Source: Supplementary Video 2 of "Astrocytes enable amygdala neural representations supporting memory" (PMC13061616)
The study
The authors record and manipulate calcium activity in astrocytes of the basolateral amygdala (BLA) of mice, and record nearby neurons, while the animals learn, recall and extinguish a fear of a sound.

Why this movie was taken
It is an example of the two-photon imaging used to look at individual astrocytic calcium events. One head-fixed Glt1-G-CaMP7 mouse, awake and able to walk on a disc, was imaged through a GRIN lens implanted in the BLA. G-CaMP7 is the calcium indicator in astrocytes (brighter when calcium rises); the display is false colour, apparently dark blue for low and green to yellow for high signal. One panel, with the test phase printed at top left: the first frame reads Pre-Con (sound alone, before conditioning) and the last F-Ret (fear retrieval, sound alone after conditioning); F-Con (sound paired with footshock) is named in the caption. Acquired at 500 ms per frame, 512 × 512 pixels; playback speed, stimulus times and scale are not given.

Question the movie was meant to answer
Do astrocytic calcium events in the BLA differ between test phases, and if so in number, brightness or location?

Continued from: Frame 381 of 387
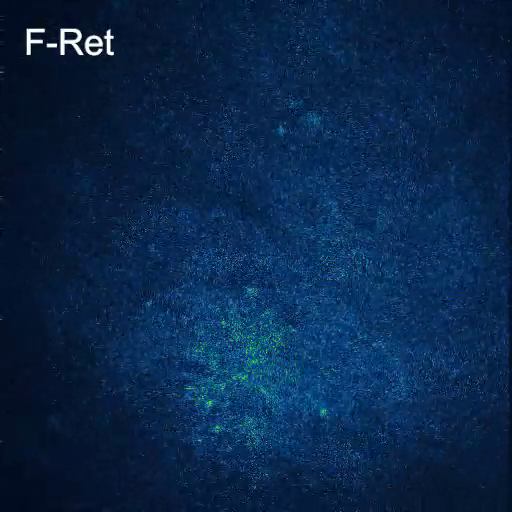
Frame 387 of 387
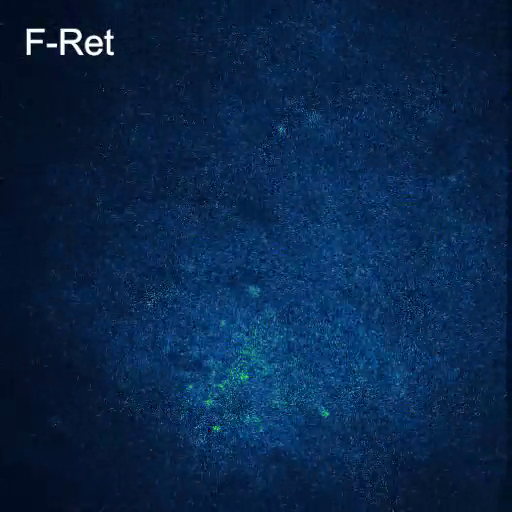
The astrocytes remain at rest as the movie ends, with no late calcium rise in the few seconds added after the conditioned tone. The patch of presumed processes changes shape from frame to frame, but its G-CaMP7 signal is about as strong as six frames ago, so this is its usual flicker and not a further step of clearance. The compact spots beside it stay in place, and the faint grain that appears elsewhere lasts only a frame or two, as noise or very brief process activity would.

The retrieval response therefore stays a single transient early in the tone, after which release and removal of calcium are probably balanced again. The patch is still the brightest tissue at rest, which favours richer indicator expression or better focus there, though a higher local calcium baseline cannot be excluded. Whether the response would shrink as fear is extinguished needs repeated tones, which are not shown here.

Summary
Astrocytes in the basolateral amygdala surround synapses with fine processes and can respond to transmitters with calcium rises, reported here by G-CaMP7. Times assume one movie frame per 500 ms acquisition. In Pre-Con, a weak, slow rise began about 8 s into the neutral sound (around frame 62), peaked around frames 66–78 and mostly faded before the sound ended at frame 102. In conditioning, the cells stayed near rest until the shock. About 1.5 s after the shock mark appeared, calcium rose across the whole field within a few frames (206–208), continued after the mark disappeared, peaked around frame 209, and cleared by about frame 229, about 10 s in all. One group beside the compact spots decayed more slowly. In retrieval, the same sound without shock was followed within 1.5–2 s by a smaller rise (frames 304–310), weak over most of the field and strongest in that same group, which returned to its pre-tone level by about frame 325 while the tone continued to frame 357. No second shared rise followed. A brief noradrenaline signal acting through α1 receptors and internal stores, then calcium pumping, probably explains the larger transients, but neither was measured.

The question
The movie answers partly. In this one field, the same tone is followed by different astrocyte calcium before and after conditioning: about 5% over much of the tissue with a late start in Pre-Con, and about 20%, with about 50% in the brightest patch, soon after onset in retrieval. The shock rise is far larger, almost a tripling. These are display values, which need not scale with calcium. Brightness and timing therefore appear to differ most. Location overlaps: the compact spots and texture show the same field in all phases, retrieval is strongest in the patch that was slowest after the shock, and the same flank takes part in Pre-Con and retrieval. Event number cannot be judged: merged signal hides individual cells, and only one example per phase is shown. The Pre-Con recording is dimmer and shows less process detail, so its rise may be underestimated. No sound mark appears during conditioning, so an unmarked tone cannot be excluded, and without an unpaired control, learning cannot be separated from sensitisation. A published GLT-1-promoter G-CaMP7 line also labels some cortical neurons (PMC4804173), so a neuronal share of the diffuse signal is possible.

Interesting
First, the neutral tone is not met by silence. The weak Pre-Con rise could be a response to novelty, a bout of arousal or walking, or spontaneous activity (moderate confidence that it is a calcium rise, low in its cause). Repeated tones with pupil and wheel recordings would tell. If it is a tone response, conditioning would make an existing response faster and stronger rather than create one.

Second, the retrieval rise decays under a continuing tone. The cells may encode threat onset, or their receptors or stores may adapt (moderate confidence in the timing, low in the cause). Fibre photometry examples in the study's other movie show a similar brief rise after the tone, large early in extinction and in renewal and small late in extinction, so the onset-like shape is not peculiar to this field. Varying tone length while imaging a noradrenaline sensor would separate a brief input from adaptation.

Third, distant regions rise almost together after the shock, then decay at different rates. This suggests a shared trigger with local clearance, rather than spread through gap junctions (moderate confidence; movement blurs the onset). The slow patch is already bright at rest, so richer expression or better focus may exaggerate it. Baseline-normalised signals with a calcium-insensitive marker, and faster motion-corrected imaging with α1 blockade, IP3R2 loss or gap-junction disruption, would test trigger, release and spread.

